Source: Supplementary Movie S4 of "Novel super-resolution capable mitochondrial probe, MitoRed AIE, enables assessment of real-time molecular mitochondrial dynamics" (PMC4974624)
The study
The authors test MitoRed AIE, a lipophilic fluorescent mitochondrial dye, for live-cell 3D dSTORM super-resolution imaging and single-molecule tracking in cultured COS-7 cells.

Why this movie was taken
It is a magnified xy view of a single mitochondrion from a longer recording (500 s in total), shown at a different time resolution. No mitochondria-damaging treatment is mentioned for this recording. Cells were stained with 5 µM MitoRed AIE for 5 min. Each dot is a computed position of a blinking dye molecule, not a conventional fluorescence image. Colour gives depth in z (bar at right, -1.00 to 1.00 µm; purple is lowest, then red, orange, yellow, white). There is one panel: a white box outlines the imaged volume. The movie opens with all detected molecules from all time points together, then changes to the time series, with fewer dots per frame. Live-imaging camera exposures were 5 or 10 ms; the time covered by each movie frame is not stated and no clock is seen in the frames provided. Scale bar 4 µm.

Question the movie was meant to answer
How are the dye molecules distributed in and around one mitochondrion in 3D, and does that distribution change over time?

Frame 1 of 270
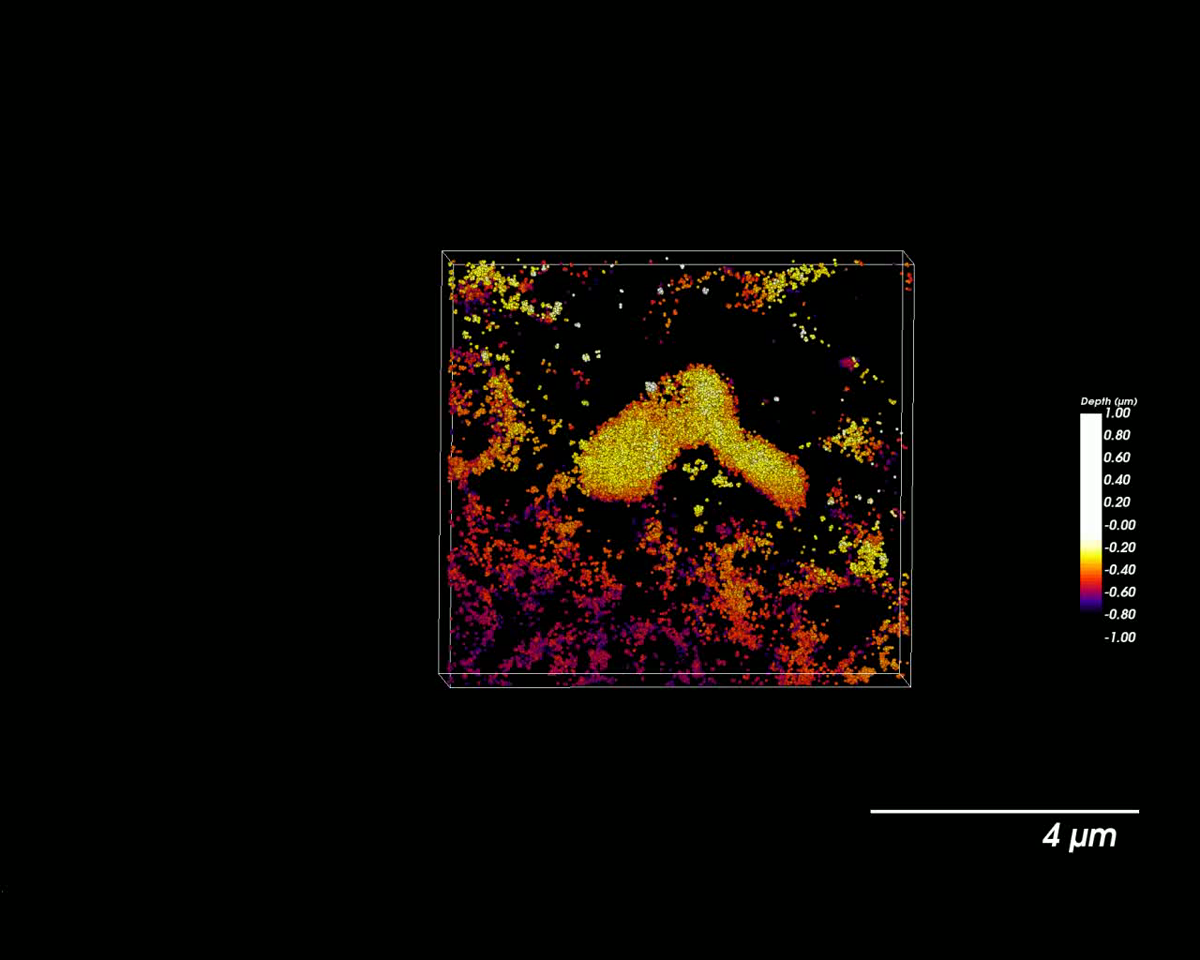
The mitochondrion in this COS-7 cell has concentrated MitoRed AIE far above its surroundings, forming a bent, dense body about 3.5 µm long, with a swollen lobe roughly 1 µm or more across joined at an elbow to a narrower arm. Mitochondria are enclosed by an outer membrane and a heavily folded inner membrane, where respiration maintains a voltage, negative inside. Many lipophilic mitochondrial dyes are positively charged and accumulate through that voltage and the abundant membrane; MitoRed AIE probably does likewise, though this frame cannot separate the two causes or resolve cristae.

The organelle's upper face lies near -0.2 to -0.4 µm, with deeper molecules along its margins, as expected of a rounded body viewed from above. Sparser dye forms clusters and partial strands around it, mostly deeper, down to about -0.7 µm. These may be dye in other membranes, such as endoplasmic reticulum or the lower plasma membrane, but no second marker identifies them.

Because this frame pools molecules from the whole recording, it shows cumulative occupancy: the lobe's width could reflect true swelling or a thinner tubule that moved. The coming time series asks whether the dye stays within this outline or redistributes as the organelle changes.

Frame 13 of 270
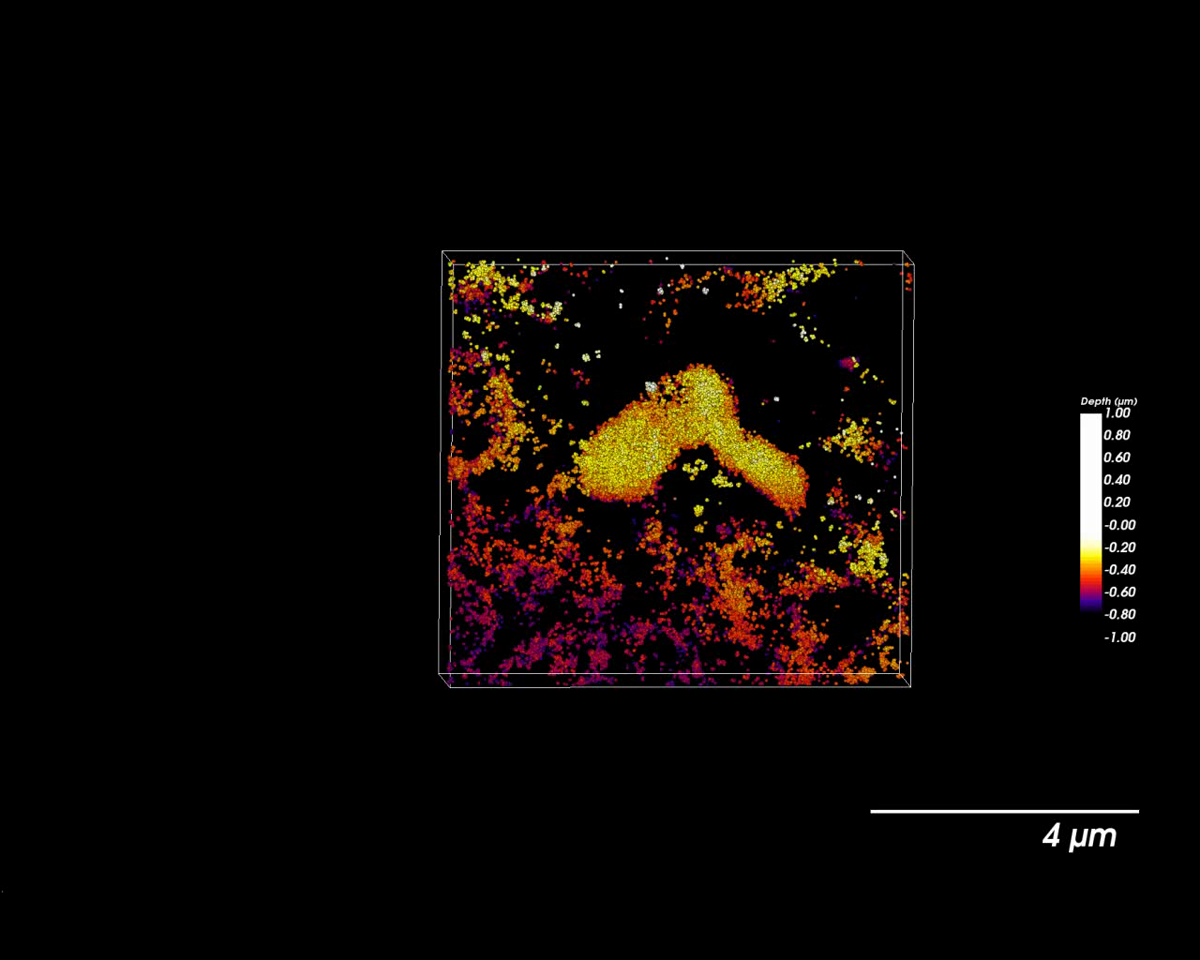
The mitochondrion and its surrounding dye show no change here, because the movie is still displaying the pooled map of all detected molecules. The matching positions therefore say nothing about whether the living organelle held still.

The pooled map does limit how far the mitochondrion could have moved. Its narrower arm is only about 0.6-0.7 µm wide with a fairly crisp border, and the hollow of the elbow holds only a few small dye clusters. An arm that swept sideways by a micrometre while well labelled should have left a broader, blurred trail, so it probably stayed near this path for most of the detections. The swollen lobe is less constrained, since modest shifts or shape changes could still have widened it. A brief excursion that yielded few detections could also be missed.

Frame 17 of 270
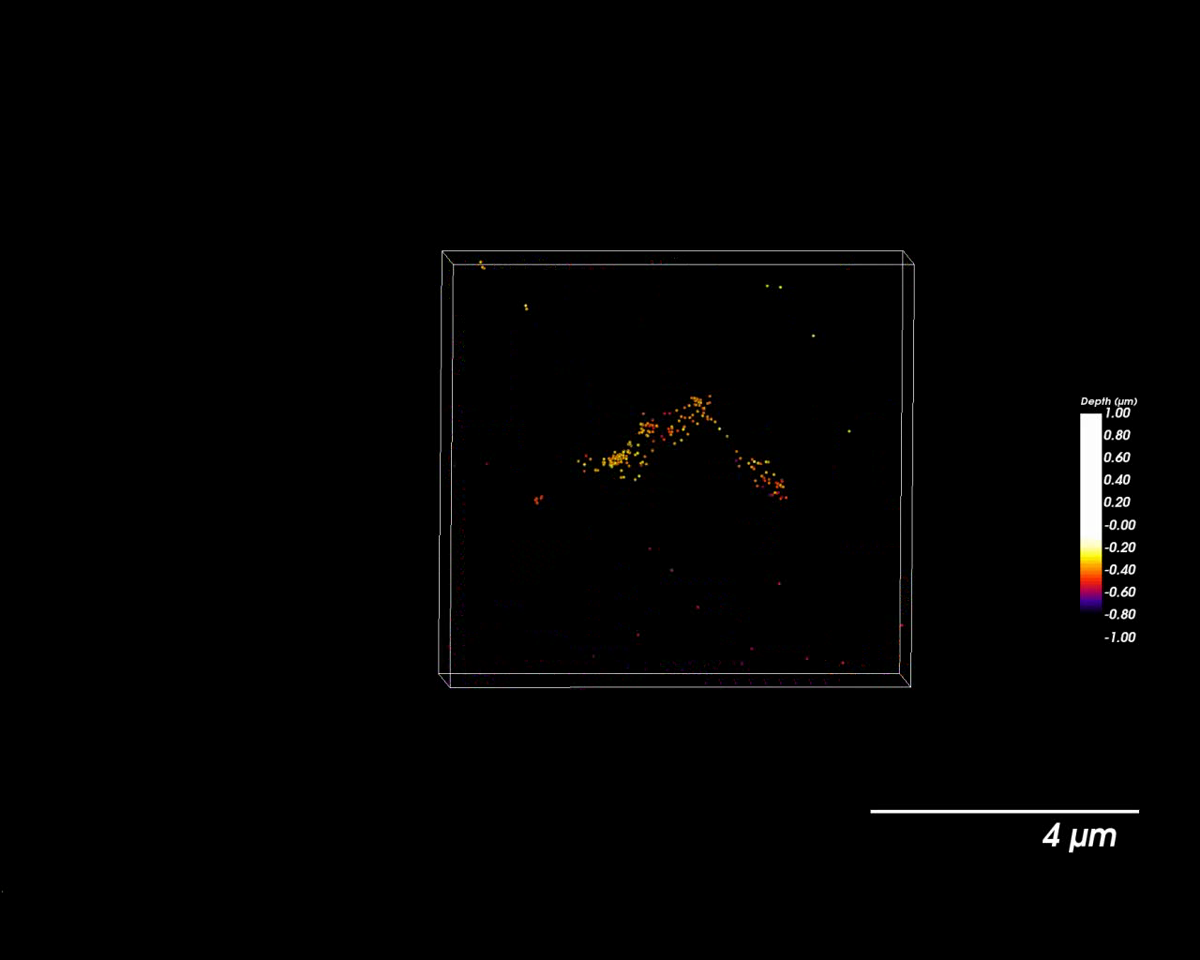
The mitochondrion now appears as a snapshot from the start of the time series, and it looks thinner than the pooled map implied. The drop in dye positions comes from the change in display, not from dye leaving the organelle. Most detected MitoRed AIE molecules still trace the bent body, so the dye is enriched there even in a short window.

Where the pooled map showed a broad lobe, molecules form a band roughly 0.5 µm across, leaving the lobe's lower part and the elbow's upper tip nearly empty. This favours a slender tubule that later shifts or swells to fill the wider outline, although sparse sampling could also leave gaps. Only a few molecules bridge the elbow and arm; that may be a narrow neck or chance, and does not show fission.

Outside, only scattered molecules appear, mostly deeper, so the surrounding strands probably built up from infrequent detections over time.

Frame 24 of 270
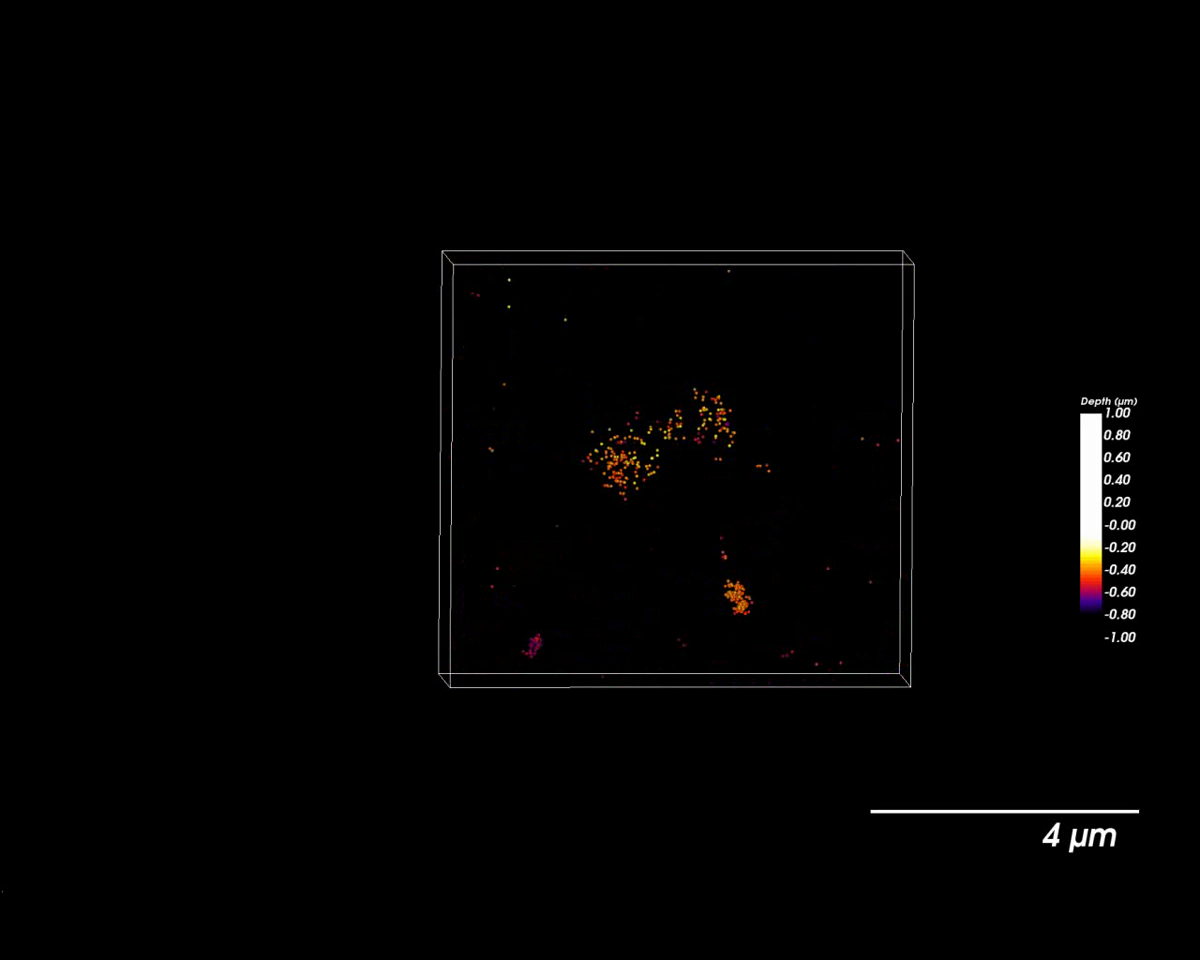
The mitochondrion's lobe appears to be rounding out. Dye positions that formed a band about 0.5 µm across now spread over roughly 1 µm, mainly toward its previously empty lower side. The spread develops over several successive snapshots, favouring real swelling, bending or folding of the tubule over chance sampling, though dots alone cannot distinguish these or show that volume rose. The arm filled in and then thinned again while staying in place, so its present gap is probably sampling rather than fission.

Away from the mitochondrion, a few dye positions below the elbow became a dense patch about 0.5 µm long near -0.4 µm, and a smaller, deeper patch appeared elsewhere. No trail links them to the mitochondrion. Each could be a vesicle, a membrane patch or a dye aggregate, or a few molecules detected repeatedly while confined. The earlier note needs correcting: some surrounding dye arises in local bursts, not only scattered, infrequent detections.

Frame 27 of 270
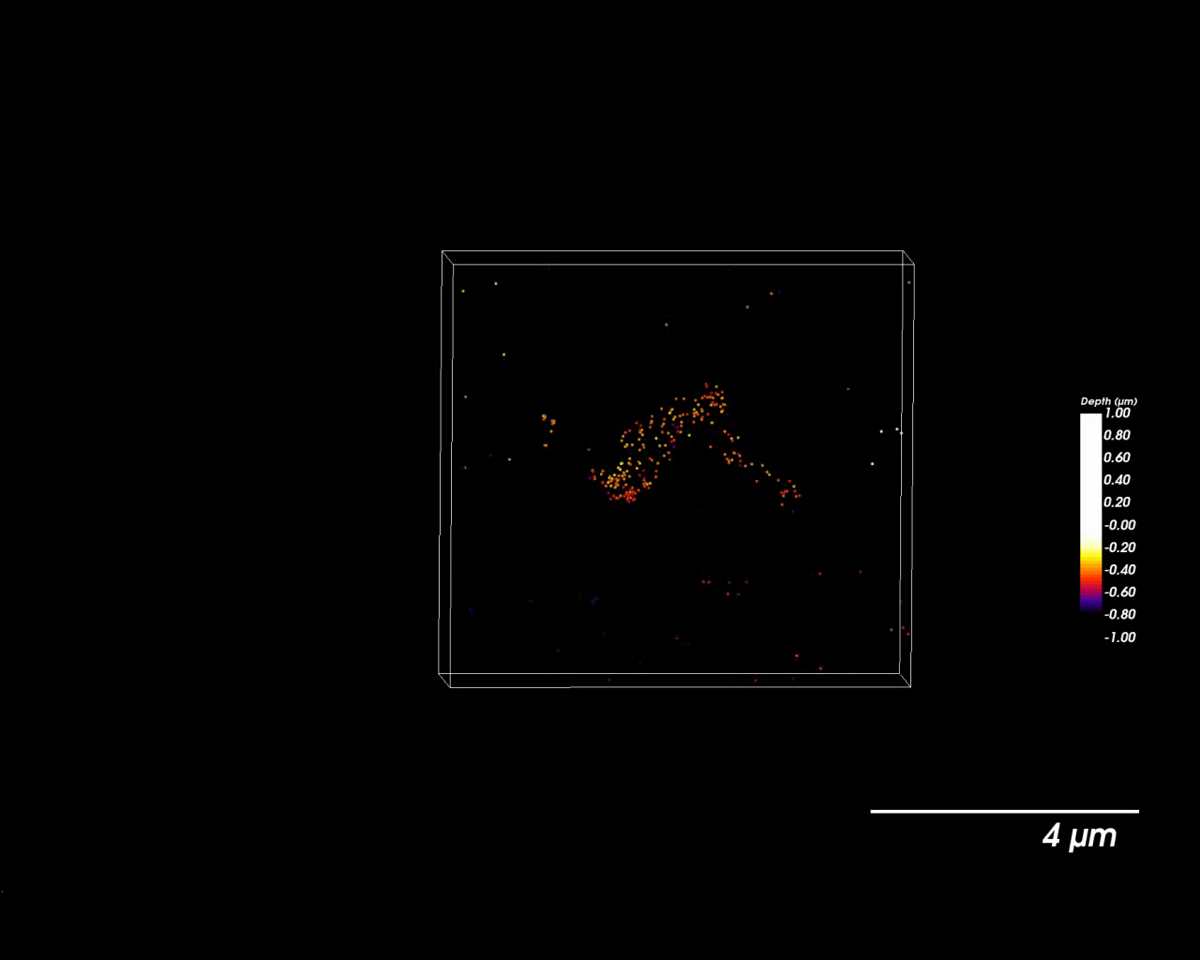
The mitochondrion's lobe has kept the greater breadth it gained, although its molecules now line up as a slanted band running from a denser lower end to the elbow. Pooling neighbouring snapshots, the lobe spans about 0.8 µm across, against about 0.5 µm in the first four snapshots. This fits real broadening or a tubule that has folded, better than a slender tubule swinging from side to side. The band itself, and the emptying of the upper outer side, may be sampling: each snapshot shares about half its detections with the one before, but almost none with those three steps earlier. The arm now joins the elbow as a chain of molecules about 1.7 µm long, supporting the view that its gap was not fission.

The dense patch below the elbow lost its upper half, then vanished, as did the smaller deep one, with no trail to the mitochondrion. Probably a few confined molecules blinked repeatedly before bleaching or going dark; a vesicle leaving the detectable volume is also possible.

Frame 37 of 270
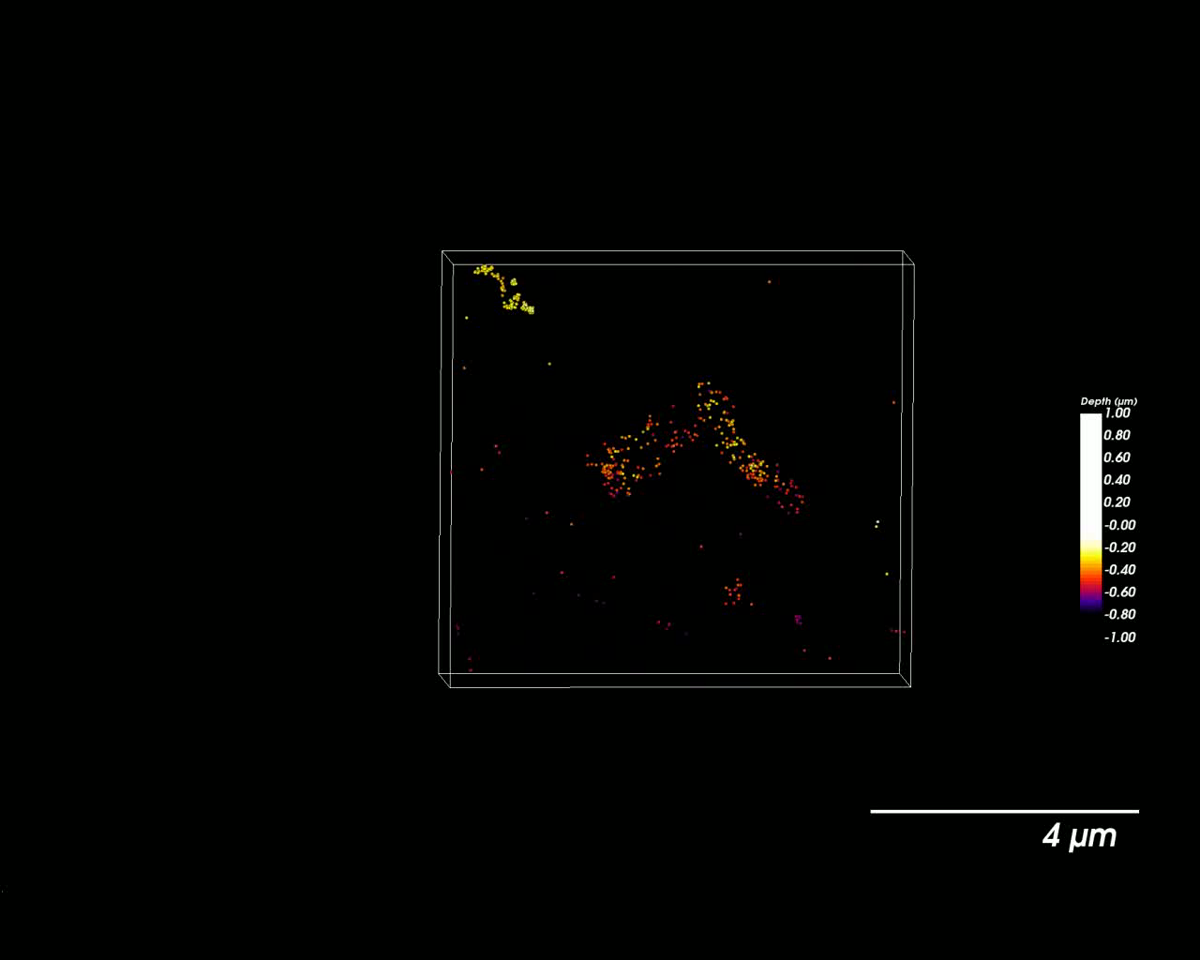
The mitochondrion is slowly changing its outline within the same bent course. Pooling the last ten snapshots, the elbow tip reaches about 0.15 µm farther out than in the opening ten, the arm is labelled about 0.25 µm farther along and is wider (about 0.4 against 0.3 µm), and the lobe is about 0.8 µm across. Elbow, arm and lobe change by different amounts, so drift of the whole field is unlikely; growth, reshaping or dye reaching more of the organelle all remain possible.

On top of this, individual snapshots of the lobe alternate between compact, broad and hooked forms around a sparsely labelled middle, which could be a curling tubule, dye at the edge of a wider body, or sampling. The arm thinned, then became densely labelled along the same path, again arguing against fission. Its far tip lies deeper (about -0.55 µm) than its middle (about -0.3 µm), so it probably slopes down.

Outside, a short shallow string curved away from the arm's tip and vanished within about three snapshots. Far beyond the lobe, MitoRed AIE appeared as a shallow patch, then a string about 1 µm long with local clumps. Each could be one dye molecule or vesicle moving and pausing, or several molecules along a membrane. Another patch below the elbow re-formed, then shrank, so some strands in the pooled map may record brief bursts.

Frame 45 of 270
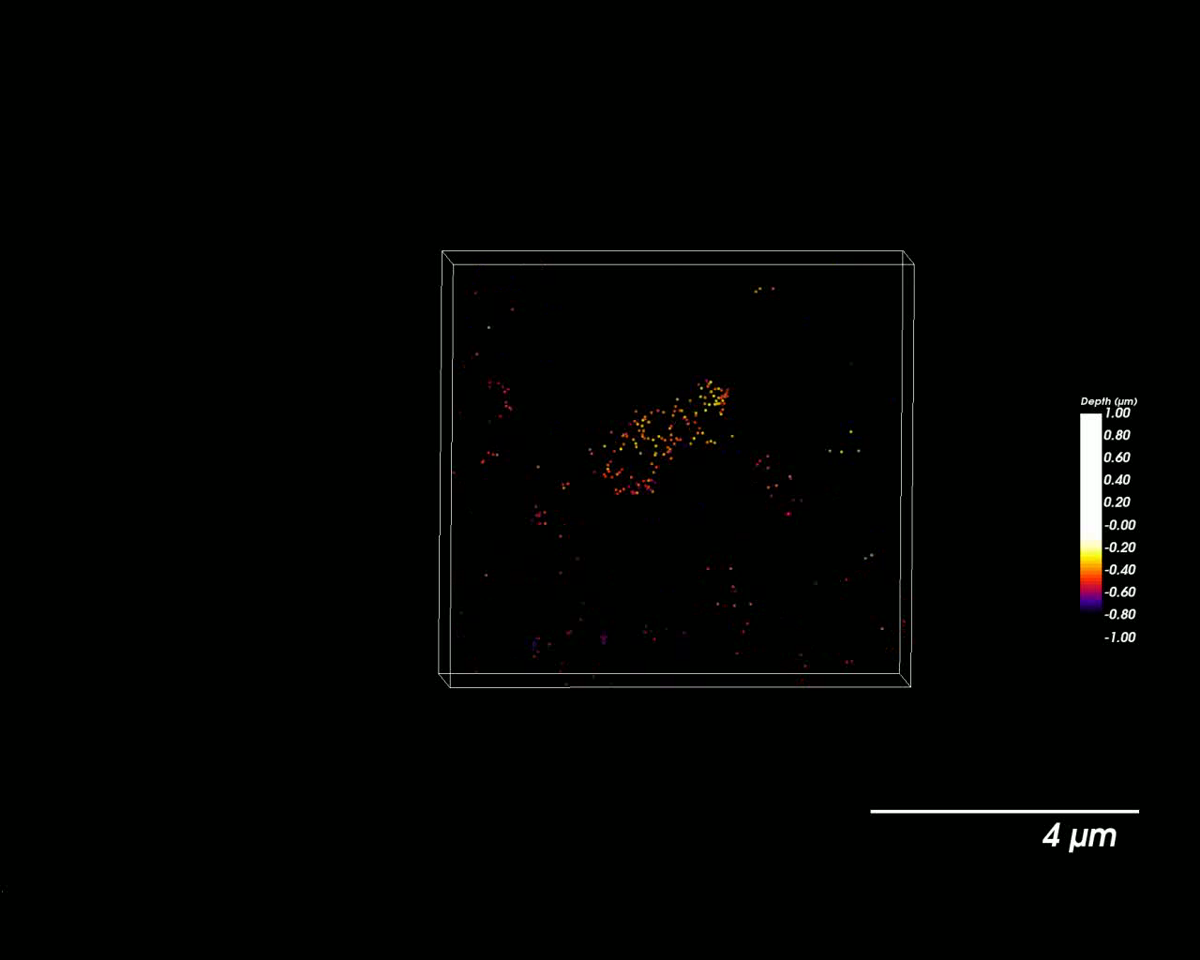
The mitochondrion's arm has lost most of its detectable MitoRed AIE, while the lobe and elbow remain well labelled. The arm first narrowed to a thin strand, then emptied beside the elbow, leaving a clump in its outer half that dwindled to a few molecules, mostly near -0.5 to -0.6 µm. Continued lobe labelling argues against a uniform drop in detection, and no displaced arm appears nearby. Local bleaching, dark dye or poor replenishment could explain this, as could tilting out of the detectable depth. Fission with loss of membrane voltage is also possible, but neither is shown, and the arm has dimmed and refilled before.

The lobe passed from a hook through a ring-like outline to a filled band about 0.8 µm wide. Such rapid alternation probably includes changing samples of one wider body, weakening the case for repeated bending.

The shallow string and the patch below the elbow vanished early, again fitting brief local bursts.

